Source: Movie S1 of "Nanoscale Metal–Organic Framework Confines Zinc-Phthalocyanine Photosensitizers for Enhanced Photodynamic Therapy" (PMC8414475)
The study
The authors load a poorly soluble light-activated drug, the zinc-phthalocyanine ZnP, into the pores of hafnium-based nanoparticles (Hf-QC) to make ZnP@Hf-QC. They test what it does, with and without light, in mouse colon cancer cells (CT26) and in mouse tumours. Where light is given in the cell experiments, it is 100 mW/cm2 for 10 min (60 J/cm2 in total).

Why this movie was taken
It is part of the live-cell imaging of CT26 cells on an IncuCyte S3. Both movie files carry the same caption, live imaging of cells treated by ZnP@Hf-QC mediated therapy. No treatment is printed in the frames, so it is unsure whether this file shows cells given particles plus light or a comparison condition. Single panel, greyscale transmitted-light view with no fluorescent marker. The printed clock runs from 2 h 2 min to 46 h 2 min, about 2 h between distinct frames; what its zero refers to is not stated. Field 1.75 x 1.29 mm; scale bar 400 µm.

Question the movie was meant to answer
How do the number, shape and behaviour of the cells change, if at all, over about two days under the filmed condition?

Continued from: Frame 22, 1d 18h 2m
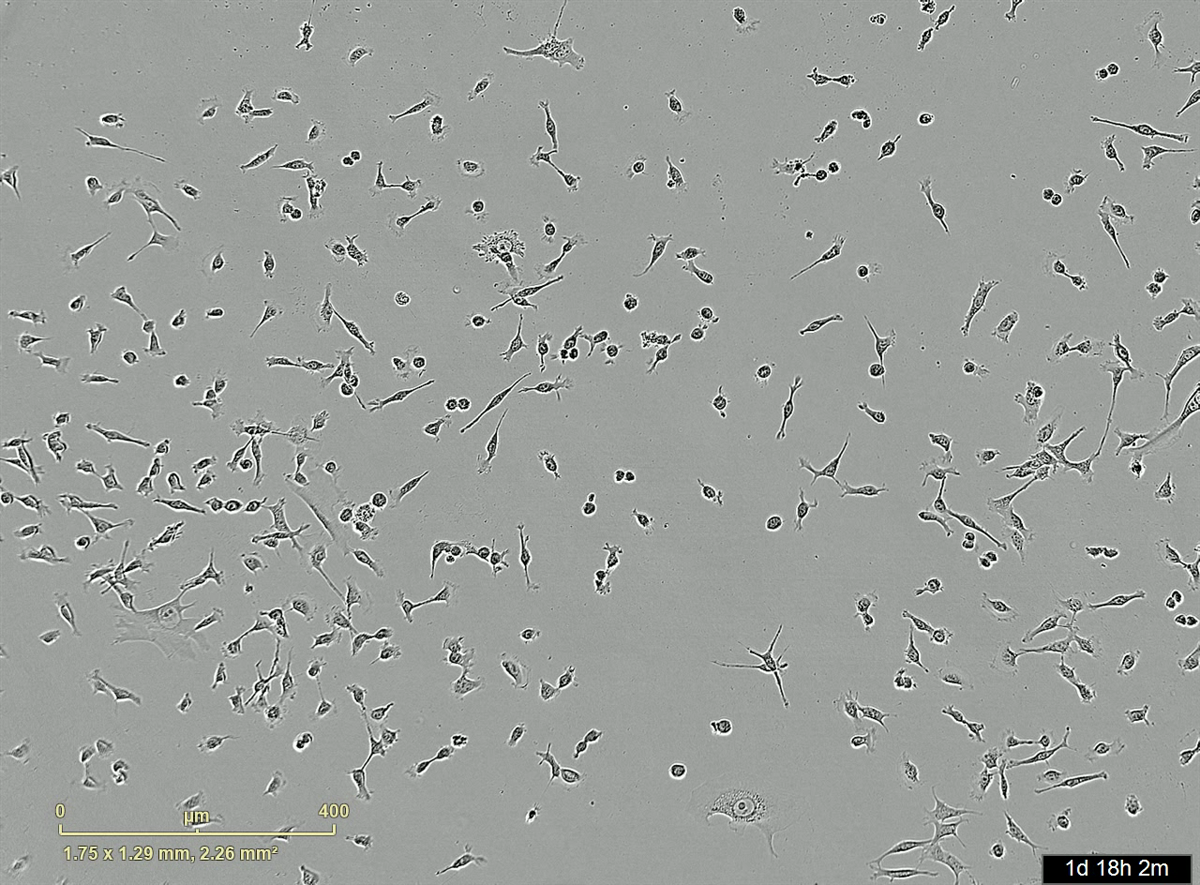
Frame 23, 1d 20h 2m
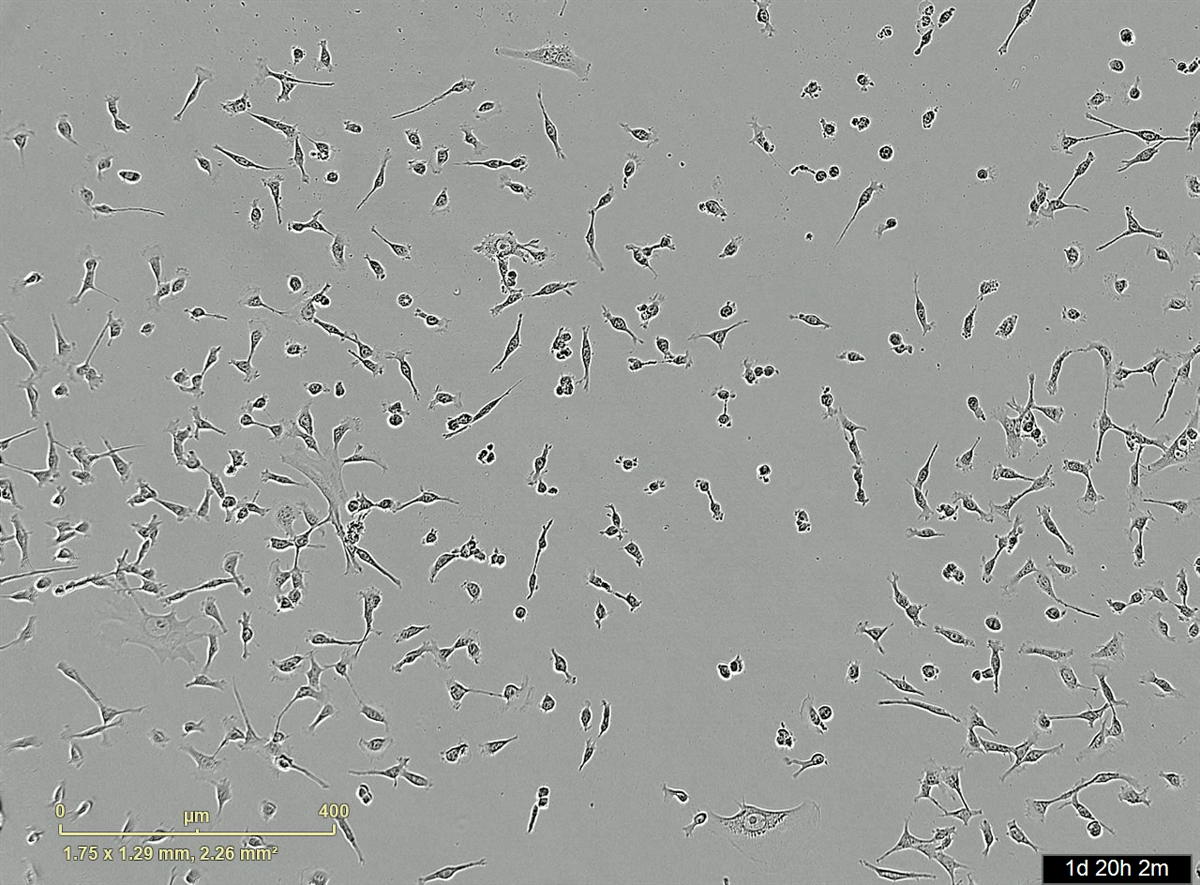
The CT26 population is still dividing and crawling, with roughly 375 bodies, and the presumed torn part of the largest flat cell is active. Its narrow sheet has re-expanded into a ridged fan with a forked tail, without an obvious nucleus. Anucleate fragments can crawl in other systems because actin assembly needs no nucleus, so a tear remains plausible, but a second cell with a hidden nucleus does too.

Other large cells repolarise: the lower-edge one spreads a lamella on its former tail side, and the upper-edge one loses its thin neck and flattens.

The giant's remains are still a granular clump, now wedged between the fragment's forked tail and several living cells. A small rounded body with a ring-like centre touches the granules. It is more likely a neighbour, perhaps taking up debris, than a surviving part of the giant, because the clump has not respread since it collapsed. The beaded cell, well away from it, remains spread around its nucleus and is now touched by neighbours.

In the centre, three dark rounded bodies lie where a spindle was, perhaps abnormal division or early blebbing. Widespread killing remains absent.

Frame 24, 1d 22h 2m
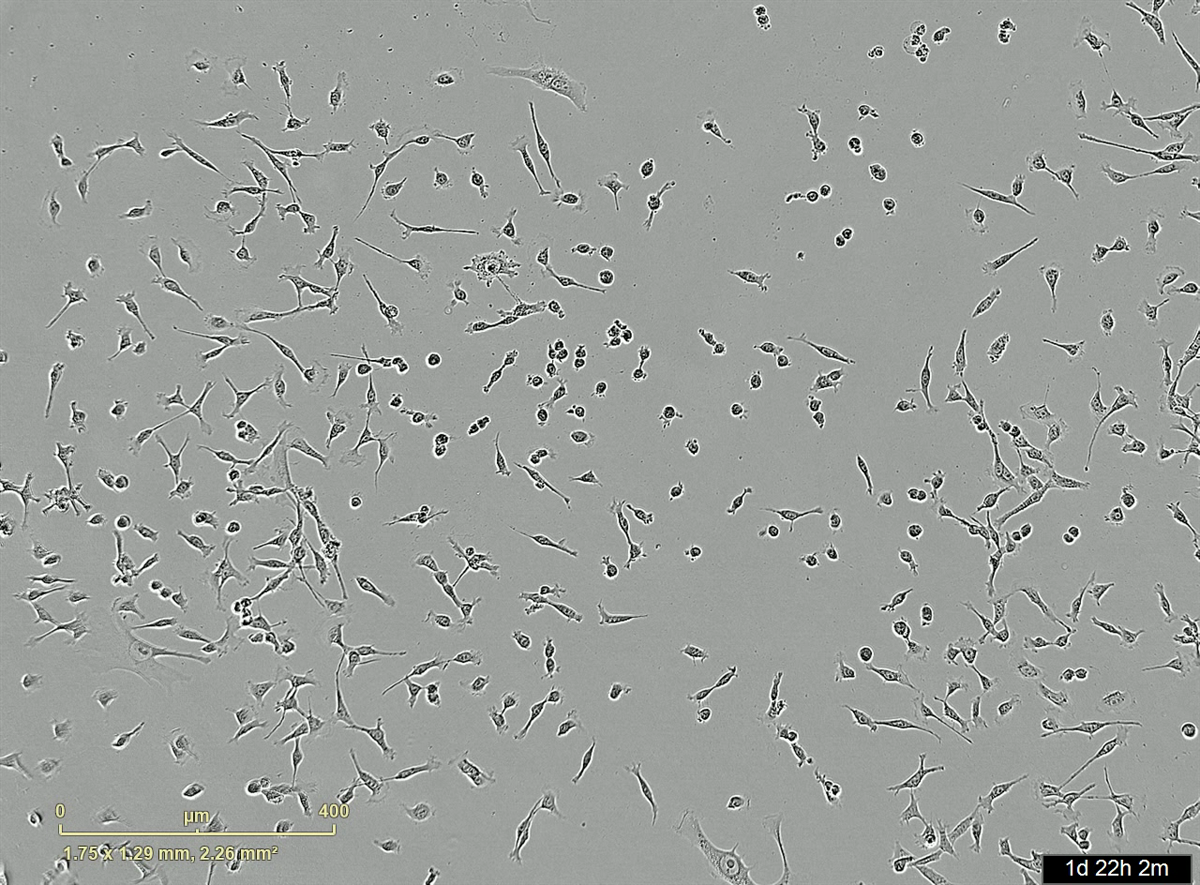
The CT26 population ends the recording alive, attached and still growing, with roughly 390 bodies against about fifty-five at the start. That is nearly three doublings, one every 16 h or so, although edge traffic makes the rate approximate. New smooth spheres and tight doublets show continued mitotic entry and cytokinesis beside long, polarised spindles. In the centre, several clusters of three or four compact bodies could be successive sister pairs, but abnormal division or apoptosis cannot be excluded.

The giant's granular remains persist as a small clump against elongated neighbours, still without spreading, which supports its death at 28 h. The granules overlie or adjoin living cells, so uptake is possible but unproven.

The beaded cell survives separately: it spreads a complete spiky fringe around a visible nucleus, joined to a neighbour by a thin strand, and has still not visibly divided.

The presumed fragment of the flat cell narrows again among crowding spindles, while the nucleated part keeps a long process. Overall, the result fits a non-lethal condition, though the treatment remains unknown.

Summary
CT26 cells use integrin adhesions and actin to spread and crawl. To divide, they retract into spheres, cleave and respread, usually within one or two 2 h frames. At 2 h there are about fifty-five sparse cells and cell-sized bodies. Rounding, doublets and respreading are widespread from 4 h on, and counts reach about 130 at 20 h, 200 by 34 h, 290 at 40 h and roughly 390 at 46 h. The growth fits one doubling about every 16 h, early and late alike, although migration across the field edges makes this approximate. Spindles repeatedly extend and withdraw processes, and by 46 h many cells touch in chains and clusters, though bare substrate remains. A giant cell rounds at about 10 h, respreads without visible division and collapses into granules at 28 h. Its remains stay a granular clump to 46 h, moved about among living neighbours. A lower-centre cell swells and beads at 36 h, and its remains probably drift afterwards. A separate cell with a beaded rim and a nucleus survives throughout.

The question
Largely answered for this condition. Cell number rises about sevenfold from 2 to 46 h (compare 2, 20, 34, 40 and 46 h), and most cells stay attached, motile and able to complete division. Shapes alternate between spindles, compact forms and mitotic spheres, with more contacts late on. The giant's collapse (28–30 h) and the swollen, beaded cell (36–38 h) are isolated losses. The paper's other movie, filmed on the same clock, is very different: roughly fifty bodies become only about seventy, many cells stay rounded in place, and fine granules cover the substrate from the start. If those granules are particles, that file is the better candidate for particles plus light, and this clean, growing culture is probably a control. Neither file names its treatment, so this is an inference. The movie cannot show ZnP uptake, singlet oxygen or the mode of death, and it cannot exclude slight toxicity without a labelled control and a death marker.

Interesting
1. The giant cell has one clear nucleus at 8 h, rounds at 10 h, respreads undivided, then seems to hold several nuclei and collapses about 18 h after rounding. Failed mitosis followed by apoptosis could explain this; cells that exit mitosis undivided may die, become senescent or keep cycling (PMC6274067) (high confidence in the collapse, low in its cause). Image a histone reporter with a caspase-3/7 dye, and compare ploidy across treatments.

2. The beaded cell keeps its ragged, granular rim for 44 h, staying near one place and widening from about 50 to 80 µm around one nucleus, with no division seen. It could be senescent, arrested or a different cell type, perhaps a macrophage-like contaminant or a particle-loaded cell (confident it persists; cause unknown). Test with EdU, β-galactosidase, CD45 staining and hafnium mapping.

3. The largest flat cell stretches between two lamellae at 38–40 h; the strand is gone by 42 h, and the presumed fragment still changes shape. Opposing traction may have torn off an anucleate fragment that keeps working actin (low to moderate; a second cell is possible). Test with nuclear and membrane labels, frequent imaging and myosin inhibition.

